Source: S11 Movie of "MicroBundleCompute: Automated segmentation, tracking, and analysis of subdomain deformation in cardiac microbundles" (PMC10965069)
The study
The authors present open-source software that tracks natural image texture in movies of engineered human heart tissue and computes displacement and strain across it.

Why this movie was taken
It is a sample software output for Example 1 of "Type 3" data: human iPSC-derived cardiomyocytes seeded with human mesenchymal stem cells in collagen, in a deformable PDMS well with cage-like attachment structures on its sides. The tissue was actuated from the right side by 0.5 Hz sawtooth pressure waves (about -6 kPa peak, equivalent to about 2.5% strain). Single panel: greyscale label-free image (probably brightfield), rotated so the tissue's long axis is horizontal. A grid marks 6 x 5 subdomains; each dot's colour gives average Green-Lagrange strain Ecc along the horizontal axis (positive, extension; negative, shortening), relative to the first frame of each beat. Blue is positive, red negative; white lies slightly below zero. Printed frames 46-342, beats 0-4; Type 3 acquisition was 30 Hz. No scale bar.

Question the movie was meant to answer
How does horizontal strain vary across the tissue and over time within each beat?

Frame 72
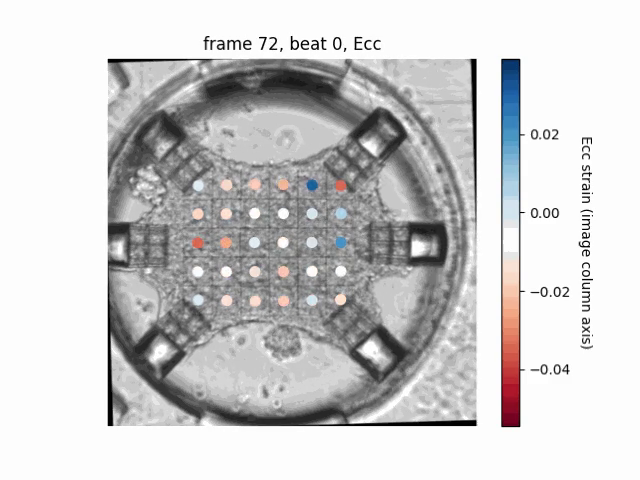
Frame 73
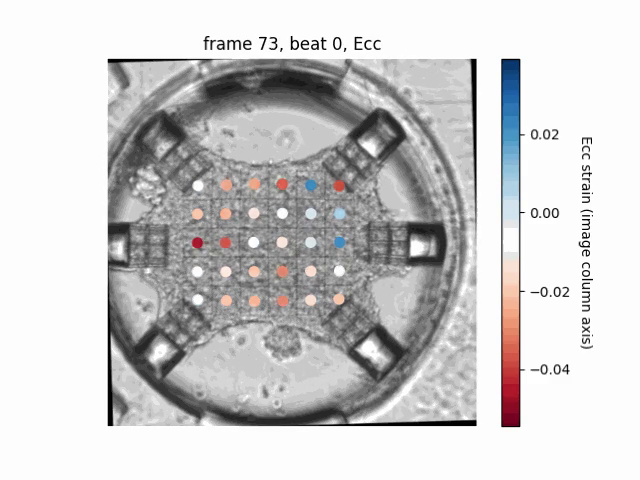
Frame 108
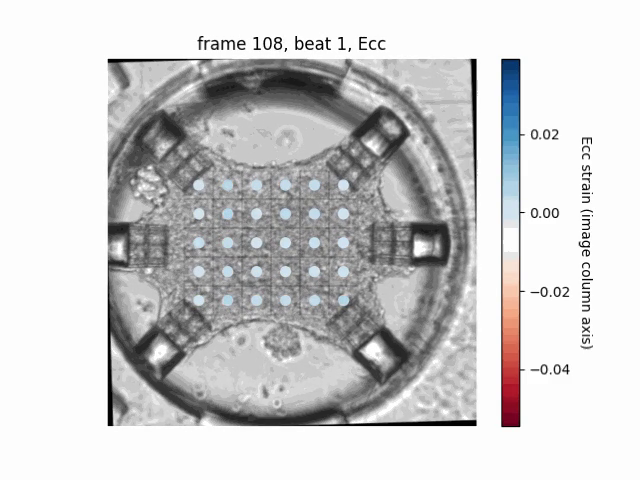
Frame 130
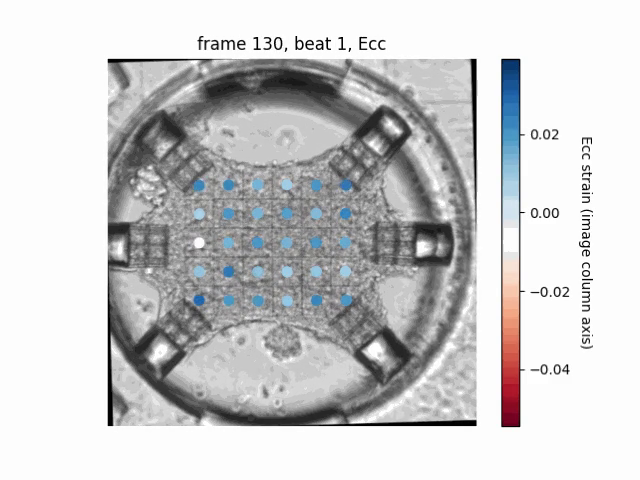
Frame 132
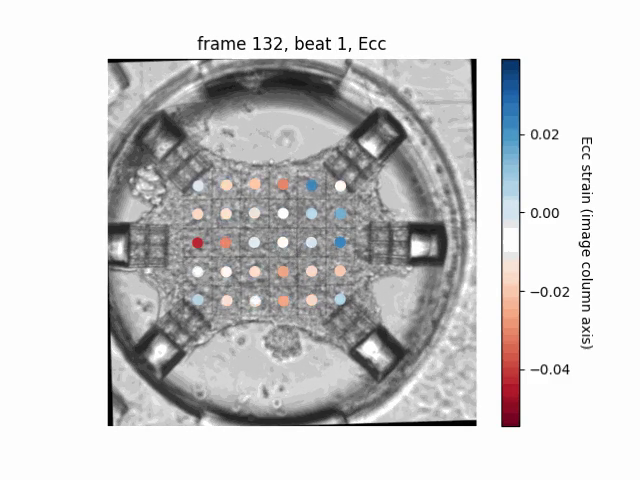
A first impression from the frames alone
The twitch keeps a 58-frame rhythm while the load repeats every 60 frames, so contraction drifts ahead of the load. Seen: inward pull of the left cages starts near clock frames 71, 129, 187, 245 and 303, and the wall snaps near 72, 132, 192, 252 and 312. Relaxation also advances by about two frames per cycle. The background describes only actuation at 0.5 Hz and does not mention a second rhythm. Inference: the muscle runs at about 0.52 Hz, spontaneously or under separate pacing, and is not captured by the load. At this drift the twitch would sweep a full load cycle in roughly 58 s, so a longer recording would test one tissue at every load phase without changing the protocol.

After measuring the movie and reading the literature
Heart tissue beats slightly faster than its stretcher
In one ten-second recording, a lab-grown human heart tissue that is pulled and released every two seconds kept a slightly faster beat, so each of its five contractions started about 60 milliseconds earlier, relative to the release, than the one before.

This rests on one tissue, one ten-second recording and five beats. No load-off recording exists, so whether stretching alters the beat is untested.

A small human heart tissue hangs between cages in a soft well. A pump slowly pulls the right wall outward and releases it, nominally every two seconds. I tracked the underlying image, not the coloured dots.

Two rhythms are present. The left cages, far from the pump, are pulled inward every 58.04±0.05 frames (5 of 5 twitches); the right wall snaps back every 59.86 frames. All 16 twitch intervals, from four regions, are below 59 frames. A separate periodic fit agrees. Both come from the same frames, so dropped frames cannot create the difference. At 30 Hz these are 0.517 and 0.501 Hz. The twitch lead over the snap grows from 0.4 to 7.7 frames, 1.81±0.05 per cycle.

The movement is contraction: cages move toward the tissue, in later beats while the wall still travels outward, and the twitch then nearly halts the right post. Nor does the release set the next beat: the delay to it shortens in 4 of 4 cycles, from 57.3 to 52.1 frames.

Spontaneous beating is the best reading, about 90%. It rests mainly on the authors' statement that none of their tissues is electrically paced. An unactuated tissue of the same data type beats at a similar mean, 58.2±2.9 frames, but is about ten times less regular; three other unactuated tissues are about as regular as this one. The authors also quote about 0.4 Hz as usual.

Against full independence, the first interval is about 0.45 frame shorter than the rest, a marginal hint of slowing. Only 0.6-13% of the load cycle was sampled. A rate pulled by stretching, or capture over minutes, cannot be excluded. S10 is the same recording, so it is no repeat.

The parts of the paper read do not report this. Fig 5 and Fig S2_3 plot only beat 0, in which twitch and release almost coincide. Fig 1 was not opened. The platform papers were not found.

Driven cardiomyocytes are known to keep their own rate below the capture threshold and to need about 15 minutes to entrain (PMC5797104); paced cells show no change after one minute of cyclic stretch (PMC6058596). This is therefore an expected, new example of a known kind. Its use is practical: this movie's beats are not equivalent, and a recording of about 64 s would, if the drift held, scan every load phase.

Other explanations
1. Separate electrical pacing near 0.517 Hz. For: very regular, more so than S13. Against: explicit statement of no electrical pacing; S3, S5 and S9 are unpaced and as regular. 5%.
2. Twitch triggered or reset by each snap. Against: delay shortens in 4 of 4 cycles, and later twitches start before the snap. 1-2%.
3. Weak coupling short of capture, with 58 frames a pulled rate. For: an Adler model gives near-linear drift below the entrainment threshold (PMC5797104); first interval shorter and marginal curvature. Against: no clear slowing over five beats. No test can be run here; a load-off record is needed. 20-25%, overlapping with the main explanation.
4. Passive transmission of the load. For: slight ramp in the lower-left cage. Against: the pulse has the other period and opposes the ramp. Under 1%.
5. Dropped frames or beat segmentation. Against: shared frames; the underlying image was tracked; printed beat numbers change at 104, 164, 223, 283 but do not alter the image. Under 1%.

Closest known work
Nearest: PMC5797104 (passages read). Theory compared with experiment for a mechanically driven cardiomyocyte: spontaneous, bursting and entrained regimes; quasi-linear phase drift below threshold; about 15 min to entrain. Same: uncaptured beating with steady drift. Differs: single cell and probe. Left as new: only the example, one 3D human tissue under about 2.5% cyclic stretch with a 3% rate mismatch for 10 s.
PMC6058596 (passages read): paced cardiac cells under cyclic stretch; no change at 1 min, early beating after 20 min. Differs: paced, frequencies locked.
PMC9541716 (passages read): spontaneous murine cultures; rate rises transiently on stretch and release. Differs: 1 min held strain.
PMC6481729 (passages read): stretch and electrical stimulus deliberately synchronised.
PMC7381147 (passages read): cyclic stretch culture of constructs that did not beat spontaneously.
PMC13492994 (passages read): later software paper, 670 tissues; no mention of this example in the passages found.
The platform papers (refs 19, 20) were not found and not opened; they could report it.

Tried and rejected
Dot colours were not used for timing: they mix load and twitch. Growing left-middle-cage displacement (0.61, 0.58, 0.65, 0.76, 0.77 px) as length-dependent force: set aside, because the upper-left cage is flat (0.95-0.99 px) and the stretch differs between twitches. Regularity as a sign of hidden pacing or entrainment: 3 of 4 unactuated tissues are as regular, 1 of 4 (S13, the same data type) is not (CV 5%), so it is undecided rather than excluded by this test. Slowing of the intervals as coupling: marginal, five beats, not used.

